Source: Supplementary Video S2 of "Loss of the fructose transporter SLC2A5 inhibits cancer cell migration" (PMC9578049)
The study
The authors use CRISPR/Cas9 to inactivate the gene for SLC2A5 (GLUT5), a fructose transporter, in human cancer cell lines, and compare edited with unedited cells in culture and in animal models.

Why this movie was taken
To compare mitochondria in living HT1080 human fibrosarcoma cells grown in culture. Top row: HT1080tdT, the unedited cells. Bottom row: HT1080tdT-ε2A5, the same line with the SLC2A5 gene edited (62 base pairs removed, early stop codon). Red is the fluorescent protein tdTomato, expressed by the cells; green is MitoTracker Green, which labels mitochondria; blue is taken to be a nuclear stain (the dye for this movie is not clearly named). Left panels show red, green and blue together; right panels show the same fields without red. A white arrowhead is drawn in the top left panel. Confocal time-lapse; frame interval, total duration and scale are not stated, and no clock or scale bar is visible in the two frames checked.

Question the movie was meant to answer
Where are the mitochondria in the cells, and how do they and the cells behave over time, with and without SLC2A5 editing?

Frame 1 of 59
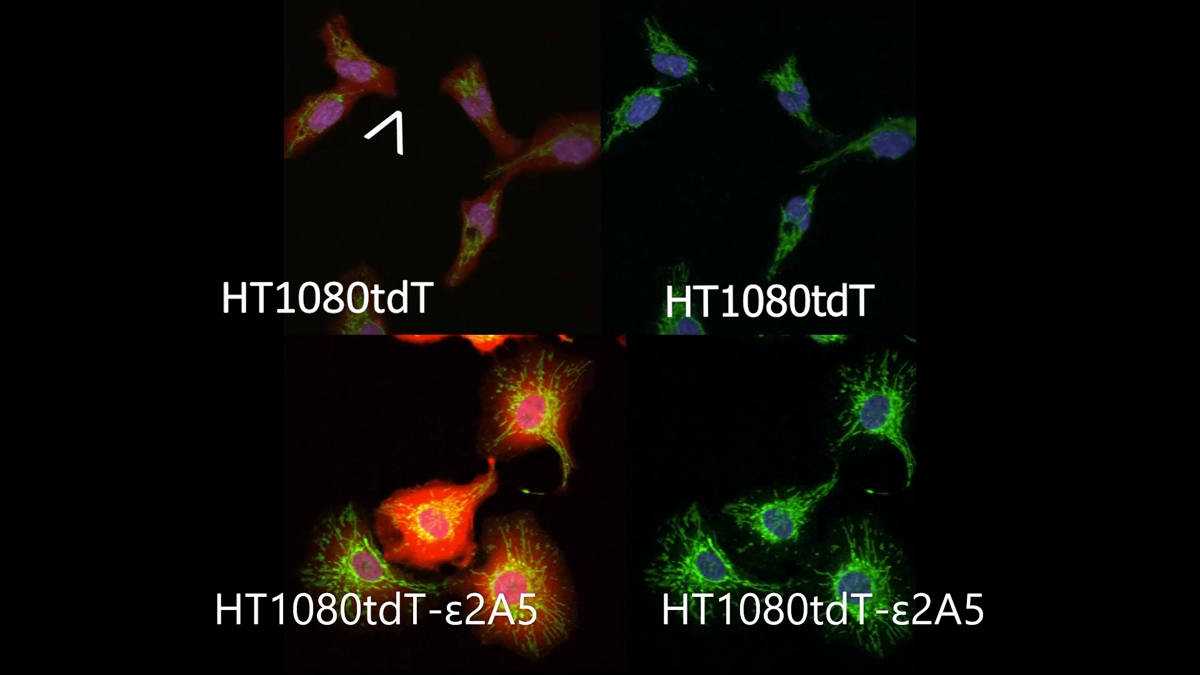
These are human fibrosarcoma cells, a mesenchymal, normally motile line that crawls by pushing out a front and retracting a tail. Their mitochondria form tubules that in mammalian cells ride microtubules on kinesin and dynein and are remodelled by fission and fusion, so their layout reflects both cell shape and where ATP is delivered. SLC2A5 encodes GLUT5, which imports fructose; the movie asks whether disrupting it changes mitochondrial placement and cell behaviour.

At the start, the unedited cells are slender and polarised, with MitoTracker-labelled tubules packed beside the nucleus and aligned along the cell's long axis. The cell by the arrowhead has a tdTomato-filled protrusion with few mitochondria in it, possibly a leading edge. The edited cells are mostly broad and well spread, and their mitochondria radiate from the nucleus well into the periphery, probably along a radial microtubule array. Even so, one edited cell has a long, curved process carrying mitochondria to its far end, and another a tapered extension, so polarity is not lost.

Both lines keep largely tubular mitochondria. MitoTracker Green reports mainly mitochondrial mass and position, not respiration, and tdTomato varies between cells with expression and thickness. With few cells and no scale, the difference is not yet attributable to GLUT5 loss.

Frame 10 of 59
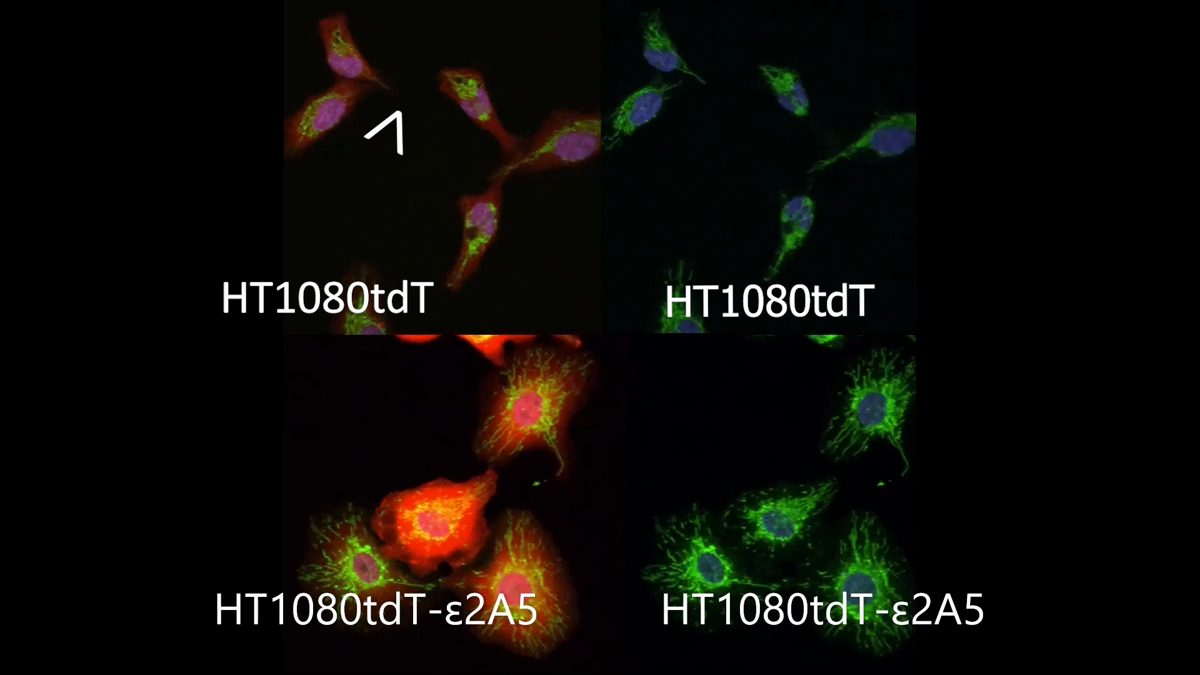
Both lines are remodelling their extensions, and the mitochondria rearrange with them. In the unedited cell by the arrowhead, the broad protrusion collapses into a thin process while the nucleus shifts away from it, and a mitochondrial tubule now runs along that process. Its tip hardly moves, so this looks more like a stretched tail still anchored at its end than the leading edge I suggested earlier, probably narrowed by actomyosin contraction as the side adhesions release. In its neighbour across the gap, mitochondria gather into a compact cluster around dark, vacuole-like spaces beside the nucleus.

The edited cells' nuclei hardly move, but so do those of the other unedited cells. The cell with the curved process withdraws it: the mitochondrial strand breaks partway through the interval, leaving a small labelled fragment at the far end, which is then drawn about half a nuclear length toward the shortening stump. That favours a mitochondrion pulled in along a process whose tdTomato is too faint to see, over one left behind by a snapped process. The brightest edited cell shortens its tapered extension. Its neighbours keep radial, peripheral mitochondria, so the layout persists even as processes are lost.

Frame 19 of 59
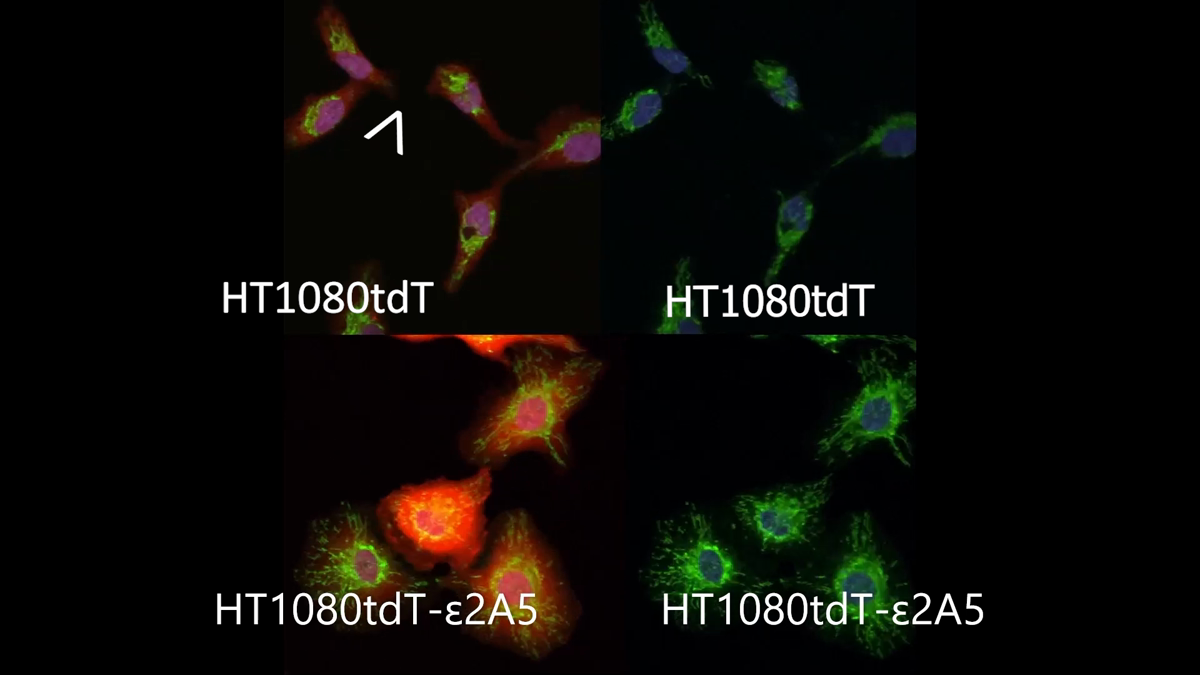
The unedited cells are shifting their bodies and nuclei while the edited cells stay mostly in place. The arrowhead cell's nucleus moves into the base of its thin process, whose tip broadens as its mitochondrial tubule breaks up, leaving a separate piece near the end. That weakens my retracting-tail reading: the process may be a re-extending front. Across the gap, its neighbour moves away from the right-hand cell and toward the arrowhead cell, its nucleus advancing by about a quarter of its own length, with mitochondria ahead of it and the trailing process thinning, consistent with actomyosin-driven rear retraction.

In the edited cell with the curved process, the isolated mitochondrial fragment disappears early, and the process shortens into a straighter spike. The cell margin becomes angular, but its nucleus moves only slightly. Mitochondria in several edited cells look shorter, including the strand between the two lower cells, now separate pieces. Fission is plausible, perhaps from imaging stress, but focus drift could also interrupt tubules. Their peripheral distribution nevertheless persists.

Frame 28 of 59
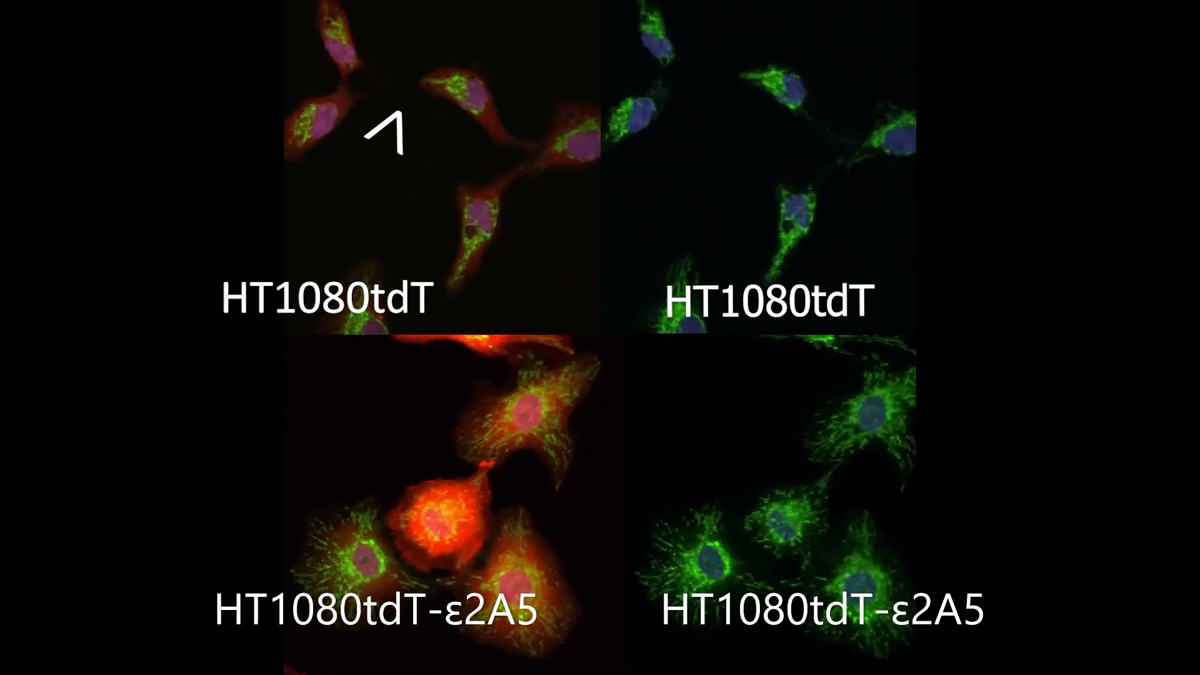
The unedited cells are redistributing mitochondria as their ends advance or withdraw, while the edited cells remodel their edges around nearly fixed nuclei. The arrowhead cell pulls its nucleus back, and the process with its isolated mitochondrial piece withdraws, so my re-extending-front reading now looks wrong. Across the gap, its neighbour's blunt front lengthens into a point and mitochondria fill its base, probably carried along microtubules. Its nucleus barely advances and its tail persists, so this is protrusion more than travel. The right-hand cell withdraws its mitochondrial strand although the tdTomato-filled bridge remains, showing that organelles can leave a process before it retracts.

Among the edited cells, the brightest rounds up and narrows its extension to a knob-tipped stalk touching its upper neighbour, consistent with contraction against a remaining attachment. That neighbour's spike lengthens slightly. Its mitochondria still form some long strands midway through, but by the end the peripheral pieces in this cell and in the brightest are about half as long as at the start. The loss of sharpness alone would shorten them less, so fission now looks likelier than changing focus, although rounding could also tilt the brightest cell's tubules out of the focal plane.

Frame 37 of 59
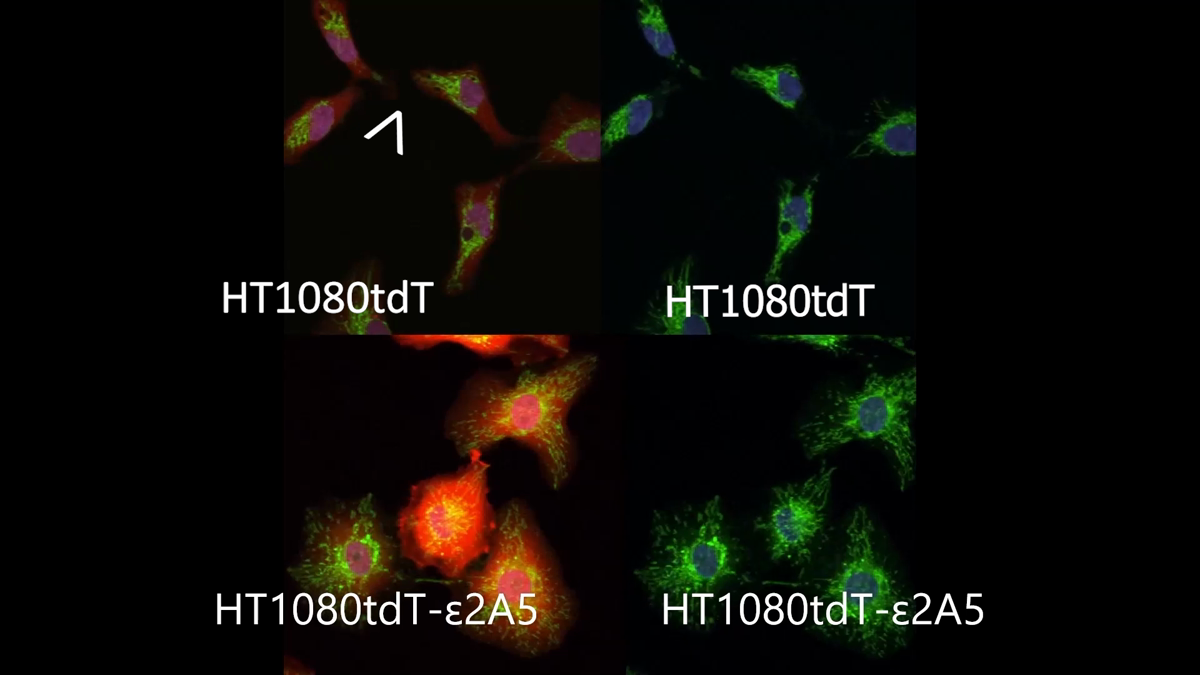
The unedited cells keep testing and withdrawing processes without much net travel. The arrowhead cell sends a thin process back into the gap, and a mitochondrial strand enters it, later leaving a separate piece near the tip. This process is therefore better read as an exploratory extension that cycles in and out than as the fixed tail or front I proposed. The bridge between the lower and right-hand cells comes apart: midway through, its tdTomato falls to almost background, the right-hand cell rounds that edge and packs its mitochondria beside the nucleus, and the lower cell keeps only a short stub with mitochondria in it. By the end a faint strand again spans the gap. The link may have detached and regrown, or thinned or lifted out of the focal plane.

In the edited group, the brightest cell changes from rounded to teardrop-shaped as its stalk widens at the base. Its mitochondria line up along that axis and extend into the stalk, probably on reoriented microtubules, so edited cells can still polarise. Its upper neighbour's lower spike broadens into a lobe filled with mitochondria. Between the lower cells the broken strand looks continuous again, from refusion or refocusing. The lower-left cell gains bright, rounded mitochondria beside its nucleus, possibly local fission or swelling from imaging stress.

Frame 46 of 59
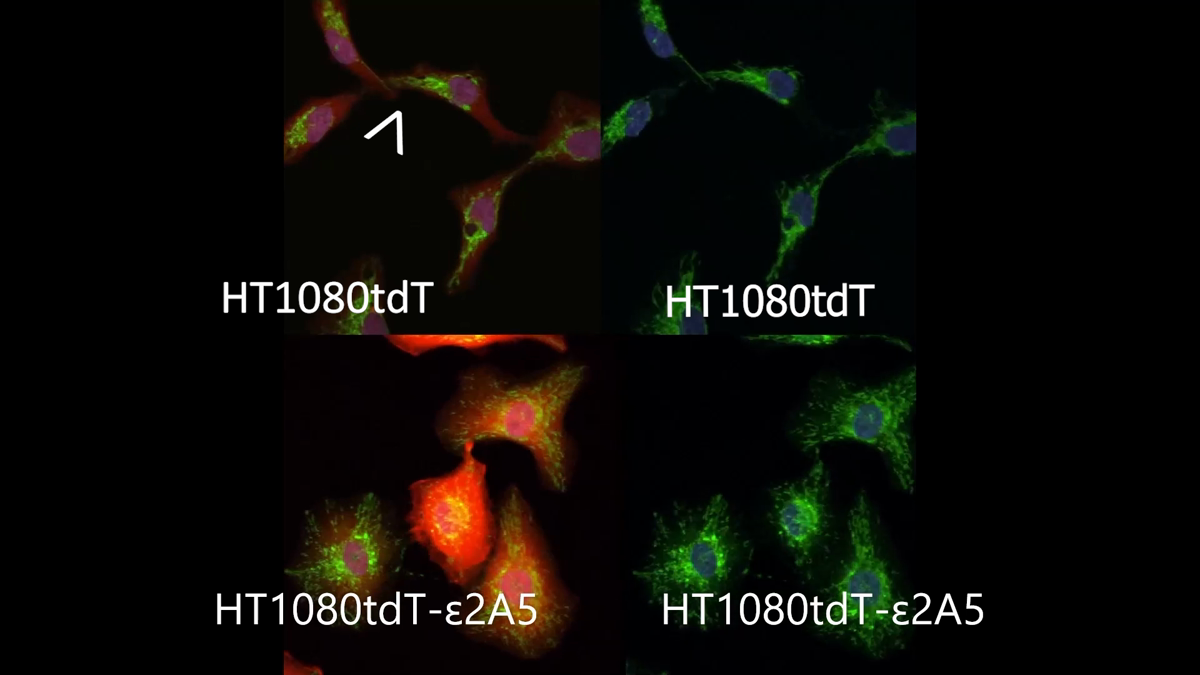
The unedited cells are now rebuilding the process between the lower and right-hand cells and sending mitochondria along it. The faint strand left after the break regains tdTomato, rising about threefold above background; mitochondria advance first mainly from the right-hand cell, and a near-continuous strand then spans it to the lower cell, whose nucleus shifts slightly that way. Because the link had just been interrupted, this looks more like two processes growing back to meet and overlap than traffic on a track that never broke, and it does not show transfer between cells. Near the arrowhead, the thin process gains a long mitochondrial thread, while the cell across the gap stretches its mitochondria-filled front until the two tips nearly or actually touch.

The edited cells again reshape around almost stationary nuclei. The brightest narrows and its edges turn concave, as expected of contraction between adhesions, while mitochondria thin out in its stalk. Between the lower cells the strand breaks up and nearly disappears. The lower-left cell keeps rounded mitochondria beside its nucleus, and peripheral mitochondria in most edited cells stay short, so fission or imaging stress has not visibly reversed.

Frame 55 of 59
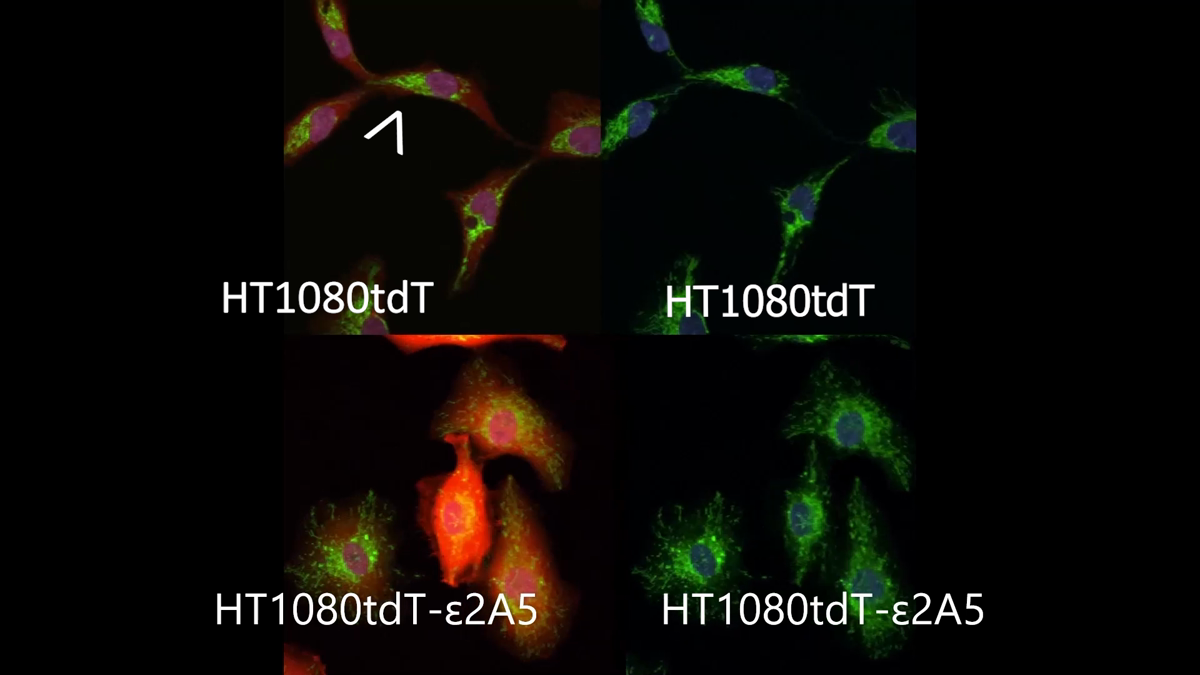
The unedited cell across the gap is now migrating: its nucleus follows its mitochondria-filled front toward the arrowhead by about two-thirds of its own length, while its tail stays stretched behind, as expected when actomyosin and microtubule motors pull a nucleus forward. Threads of mitochondria from both left-hand cells reach the same meeting point, though fusion or transfer cannot be judged. In the other bridge, the right-hand cell abruptly pulls its mitochondria back late in the interval, while the lower cell's strand stays extended. The apparent continuous strand was therefore probably two cells' mitochondria meeting in overlapping processes.

The edited upper cell retracts its long corner, pushes out its opposite upper margin, and shifts its nucleus more than half its length away from the lost corner, nearly as far as the migrating unedited cell's. My description of nearly fixed edited nuclei no longer holds for this cell. Its mitochondria stay widely scattered. The brightest cell narrows into a spindle; its stalk tip forks into two prongs against that neighbour, and the space between them then fills in, probably by membrane spreading between adhesions. It again carries mitochondria into the stalk, probably along realigned microtubules.

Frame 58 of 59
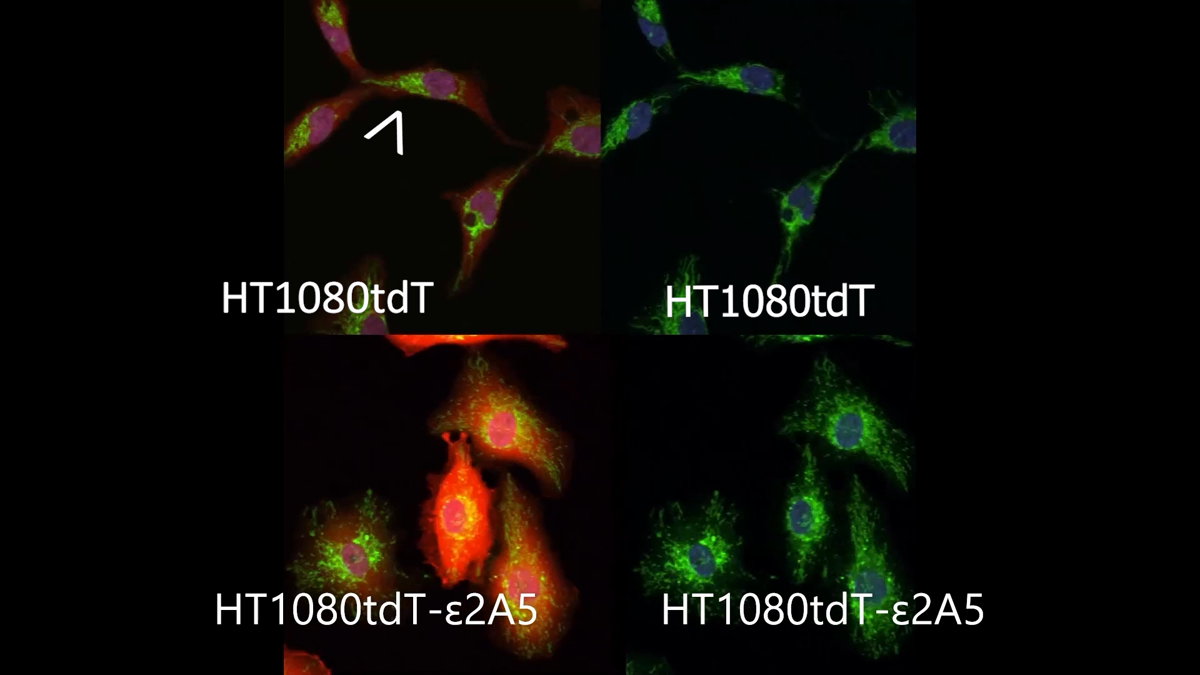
The unedited cells again bring mitochondria together in the process linking the lower and right-hand cells: a near-continuous strand is restored across the gap opened just before. The tdTomato link persisted through this loss and return, so quick back-and-forth transport along microtubules is plausible, perhaps in overlapping processes; it still does not show transfer. In the right-hand cell, a round space free of tdTomato becomes sharply visible beside the nucleus, probably a vacuole enlarging or coming into focus, since fainter ones appeared there earlier. The cell across the gap keeps its mitochondria-filled front at the meeting point, but its nucleus barely advances, so its migration has slowed or paused, though this is a single time step.

Among the edited cells, the brightest broadens slightly, with jagged fringes along its sides, while its stalk tip opens into prongs again. Membrane is probably retracting between remaining adhesions at the tip while the sides protrude or leave retraction fibres. Its nucleus stays put and mitochondria remain in the stalk. The upper cell holds its new nuclear position, with mitochondria scattered to its corners. The contrast between slender and broad cells thus lasts, though so few cells cannot tie it to GLUT5 loss.

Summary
HT1080 cells move by extending and withdrawing processes, while mitochondria are redistributed within them, probably by motors on microtubules. At frame 1, the unedited cells were slender, with mitochondria beside the nucleus and along the long axis. The edited cells were broader, with long mitochondria radiating to the periphery.

By frame 19, the unedited cell by the arrowhead had drawn its broad protrusion into a thin process, which then withdrew and re-extended. From frames 28 to 46, its neighbour filled a lengthening front with mitochondria; by frame 55, its nucleus had followed. The bridge between the lower and right-hand cells lost mitochondria, nearly vanished at frame 34, and reformed by frame 46 with mitochondria spanning it; these retreated near frame 55 and returned by frame 58.

The edited cells also changed. The curved process was gone by frame 19, the brightest cell became spindle-shaped, and the lower-right cell became elongated. Nuclei ended about 0.3–1.3 nuclear lengths from their starts in the unedited cells and 0.3–0.9 in the edited cells, so my "nearly fixed" description was too strong. The movie holds only 20 distinct time points, and real times are unknown.

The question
The movie answers this partly. Mitochondria lie about twice as far from the nucleus in the edited cells (median roughly 0.5–0.8 nuclear lengths, against 0.25–0.35), but those cells are also about two to three times larger relative to their nuclei. As a fraction of the way from nucleus to margin, the two lines overlap, and mitochondria reach the margins or processes in both. Wider spreading, rather than a different placement rule, could therefore explain most of the contrast.

Behaviour differs less clearly. The unedited cells cycle thin processes and make contacts (frames 37–58), but edited cells also polarise and shift, and nuclear displacements overlap between lines. With one field per line, no scale and no rescue, the movie cannot attribute the difference to GLUT5 loss, or show altered respiration.

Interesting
Mitochondria can leave the unedited bridge while its tdTomato remains (frames 22–28 and 55), yet the bridge itself is almost lost at frame 34 before mitochondria return. Transport may be regulated separately from process retraction, but the tracks need not persist: two processes may regrow and overlap. I am fairly confident of the movements, but not of the mechanism or of any transfer. Imaging microtubules, applying nocodazole, and mixing cells with differently labelled mitochondria would test these.

Three of the four edited cells' peripheral mitochondria shorten to about half their initial length, mostly by frames 16–28, and stay short; the unedited cells show no lasting shortening. Reduced sharpness explains only part, so sustained fission is likelier than focus alone, with moderate confidence; tilting out of plane remains possible. Imaging light can reshape mitochondria, although fibroblasts stained with MitoTracker Green did not develop the beading seen with red dyes (PMC11853634). Z-stacks, lower light doses and DRP1 inhibition in both lines would help.

A round, dark space stays beside the nucleus of the lower unedited cell, bordered by mitochondria (frames 1–58), and a similar one becomes sharp in the right-hand cell at frame 58. They exclude tdTomato, so they may be vacuoles, perhaps macropinocytic or endolysosomal, or lipid droplets. Their identity is a guess. Dextran uptake, LAMP1 and neutral-lipid staining would distinguish these.

